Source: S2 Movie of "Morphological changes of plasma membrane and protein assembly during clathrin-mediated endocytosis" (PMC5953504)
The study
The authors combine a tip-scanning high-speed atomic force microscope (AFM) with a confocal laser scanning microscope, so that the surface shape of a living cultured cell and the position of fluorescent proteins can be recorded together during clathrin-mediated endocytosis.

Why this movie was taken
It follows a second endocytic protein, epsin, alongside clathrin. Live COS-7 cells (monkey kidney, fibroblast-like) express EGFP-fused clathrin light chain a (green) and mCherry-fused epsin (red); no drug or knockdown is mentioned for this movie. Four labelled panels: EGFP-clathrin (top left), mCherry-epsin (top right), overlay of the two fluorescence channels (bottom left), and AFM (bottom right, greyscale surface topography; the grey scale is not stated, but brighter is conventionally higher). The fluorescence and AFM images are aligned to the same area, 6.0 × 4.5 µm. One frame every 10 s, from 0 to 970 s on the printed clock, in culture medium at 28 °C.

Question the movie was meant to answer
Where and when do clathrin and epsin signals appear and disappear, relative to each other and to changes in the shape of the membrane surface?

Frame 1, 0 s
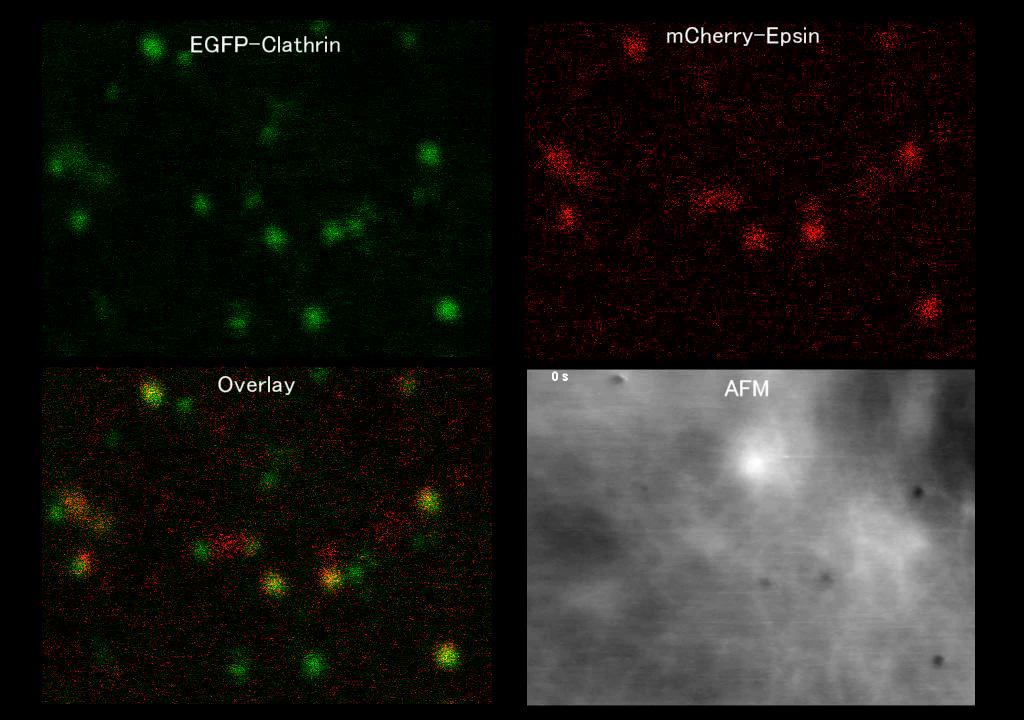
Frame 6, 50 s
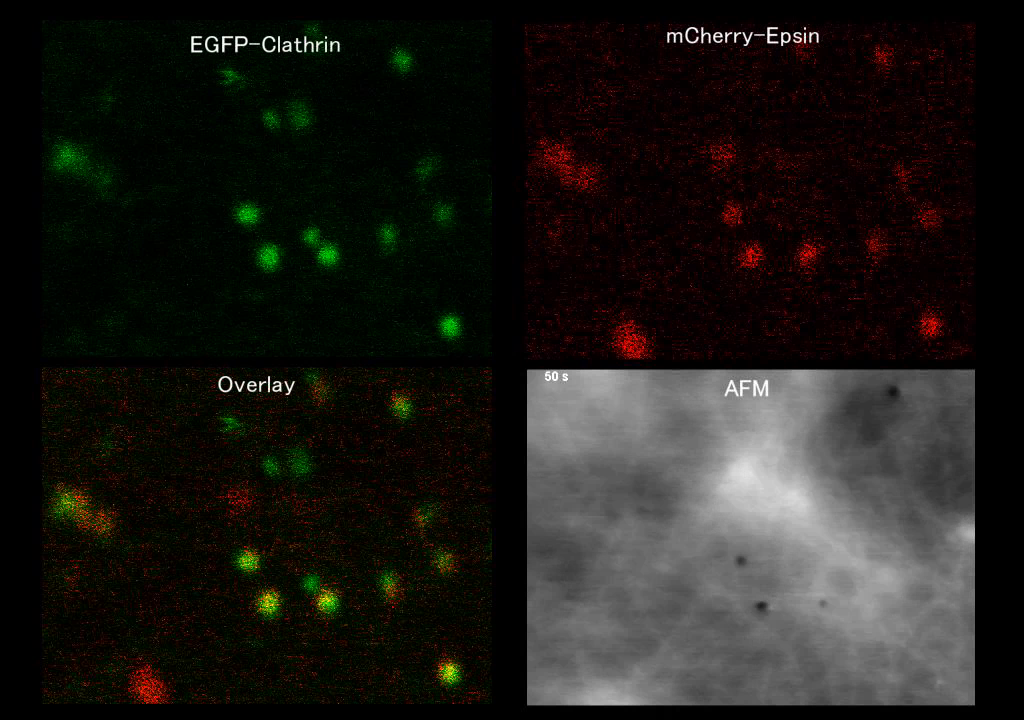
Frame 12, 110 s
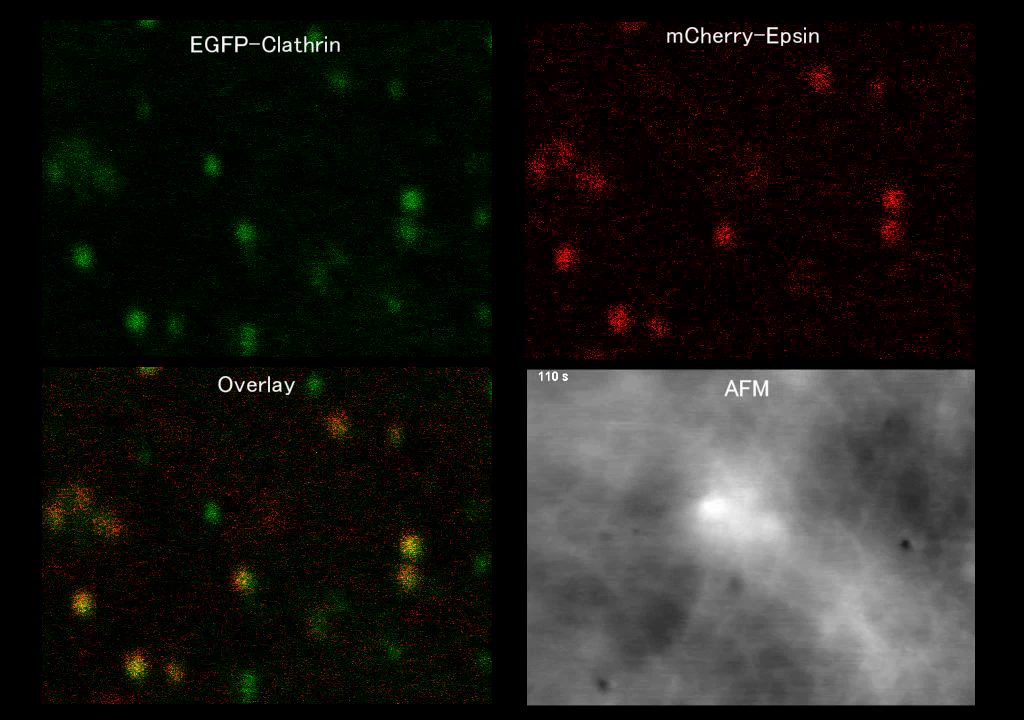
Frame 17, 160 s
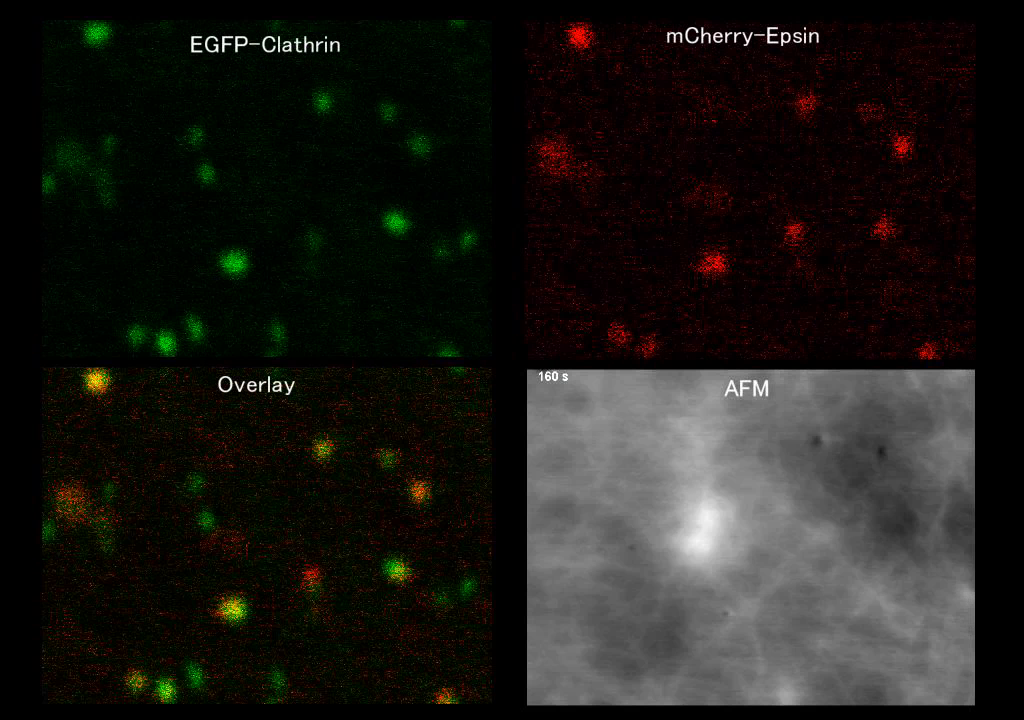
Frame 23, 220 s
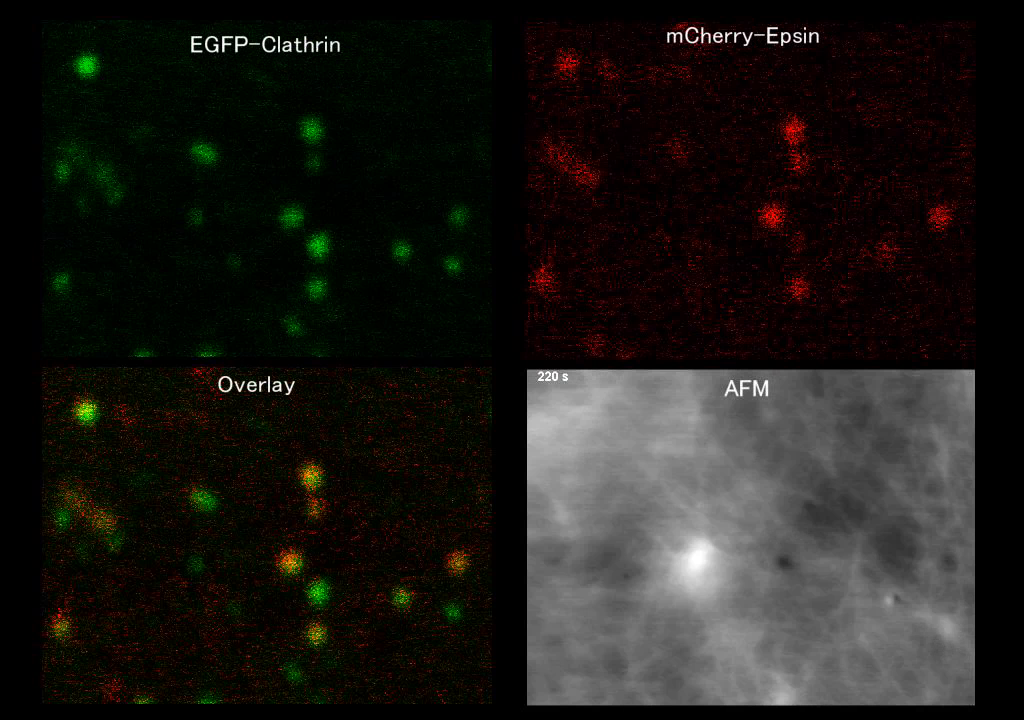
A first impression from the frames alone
Pits and coats ride a persistent one-way surface flow past some stationary structures. Seen: tracked pits and coats shift steadily the same way throughout. Examples are the central pit pair at 0–50 s, the right-margin coat at 250–380 s, the central pit at 360–380 s, the left-of-centre pit at 490–520 s, the right-hand coat at 810–880 s and the lower-central coat at 940–970 s. By eye from the contact sheets, using the 6 µm field width, the speed is roughly 5–9 nm/s. Over 970 s that would replace about a field height of membrane. Simple stage or scan drift does not fit, because at 420–520 s the bright left mound stays nearly fixed while a nearby pit moves, and the left coat cluster holds its position. Inference: the dorsal cortex flows, probably as centripetal actin flow, and carries coated pits with it. The notes do not mention this. It changes how 'same site' reuse, neighbour distances and capping bumps should be read. Centripetal cortical flow is known in other cells; its link to pit opening and closing at single-pit resolution looks less explored.

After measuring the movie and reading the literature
Coated pits ride a one-way surface flow
In one filmed cell region the imaged upper surface and its clathrin-coated pits slide steadily one way at about 0.3–0.45 micrometres per minute for 16 minutes, while two clusters of the same coat proteins stay fixed, so simple instrument drift is an unlikely explanation; what drives the motion was not tested.

What could not be tested comes first: this movie has no bead on the glass, no actin label or drug, no cell edge in view and no recording without the AFM tip. The cause of the motion is therefore open.

The motion itself is solid. Tracked without any directional prior, 84 of 86 clathrin coats outside the left cluster zone move down, at a median speed of 5.8 nm/s; 98% of 66 epsin tracks do too, and shuffling the frames removes the direction. The AFM surface shifts down-left at about 7 nm/s in all 97 frame pairs, nearly uniformly across the field, adding up to about 7 µm in 16 min. All 29 tracked AFM pits go the same way, at a median 1.04 of ridge speed.

Is it drift? Two clathrin/epsin clusters at the left edge stay fixed: horizontal bands in kymographs, crossed or flanked by sloping coats. Clathrin there correlates in the lab frame, the rest in the moving frame at 150 s. Stage drift would carry everything. AFM drift alone would part pits from their coats, but that offset is nearly constant. The mound the reader used is weaker evidence: it holds still for about 120 s only.

The best reading is two layers: a moving dorsal cortex that carries pits, over fixed ventral clusters. That the clusters are ventral is inferred from literature on plaques and, weakly, from their lack of an AFM dip. The speed, 0.33–0.44 µm/min, is ordinary for lamellar actin flow. Whole-cell sliding over fixed plaques and tip drag along image y remain possible.

Some measurements cut the other way. Only 67% of clathrin tracks exceed 0.6 of ridge speed, and about five slow ones lie away from the clusters. Coats over pits read 0.85 of ridge speed, which a 6% image mismatch explains only in part, so exact carriage without slip is not shown. Of five other movies only S3 shows a like flow, and weaker.

I found no report of the flow in the source paper. It calls pits diffusing, and one legend defines specimen drift as the mean displacement of all pits, a rule that would count such a flow as drift. S6 Fig shows coats descending within crops without comment. Cortical flow is well known. What is left as new is seeing single pits and their coats move with the surface past fixed clusters, in one cell. Practical lesson: measure site reuse and pit diffusion in the moving frame.

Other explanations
(1) Cell body advancing or retracting over fixed ventral plaques, about 20%. For: AFM velocity nearly uniform over the field. Against: about 7 µm in 16 min is fast for a COS-7 cell (general knowledge). Not excluded; edge not seen.
(2) AFM tip dragging the surface along the slow-scan axis, about 10%. For: motion mainly along y, same sense in S2 and S3. Against: speeds differ widely among movies, S5-after mostly reverses, and there is a steady leftward part. No fluorescence-only control found; S4 Fig tests pit shape and tip skipping only.
(3) Stage or specimen drift, about 4%. Against: clusters fixed in the same images. It would need the clusters to be fixed to the optics, yet they carry both proteins and fluctuate.
(4) AFM scanner drift alone, about 1%. Against: fluorescence moves too and the pit-coat offset is stable.
(5) Chance linking, under 1%: shuffled frames give no direction.

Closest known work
Nearest opened: PMC2731173 (by passage). Coated pits on the free surface; long-lived plaques and hotspots only on the adherent surface; mobility partly blamed on 'overall movement of the cell', and analysis restricted to relatively stationary objects. Same: fixed versus mobile clathrin structures. Differs: no surface flow measured, no topography.
PMC2535565 (by passage): phase-contrast features and actin flow together in the lamellum at 0.05–2.5 µm/min. Same: speed class. Differs: no clathrin pits.
PMC5953504 (source, opened): same pits; lateral motion treated as diffusion plus drift.
Abstract only, not opened: PMC8043254 (actin retrograde flow drives dorsal actin cables rearward in fibroblasts); PMC12849310 (Dictyostelium: cortex flows while surface particles do not move, a contrasting case); PMC5299216 (bead carried rearward on the lamellipodium); PMC10393992 (HS-AFM of pit closing).
Left as new: seeing open pits in topography and their coats in fluorescence move with the surface ridges past fixed clusters in one field.

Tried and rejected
First AFM pit tracking was swamped by the printed 'AFM' label and clock; redone with those areas removed. First pit-coat offset regression used collinear columns; redone. A first mean projection of the other movies ran out of memory. The stationary mound as evidence against drift was downgraded: fixed for only about 120 s. Cytochalasin B as a test of actin dependence is uninformative because the untreated panel barely flows. Caveolae as a fixed reference come from a different movie. My earlier wording 'with little or no slip, from appearance to closure' was withdrawn: it was not counted per pit, and the 0.85 coat ratio speaks against the first part. Movies S6, S7, S8 and S10 were not opened (limit of five).

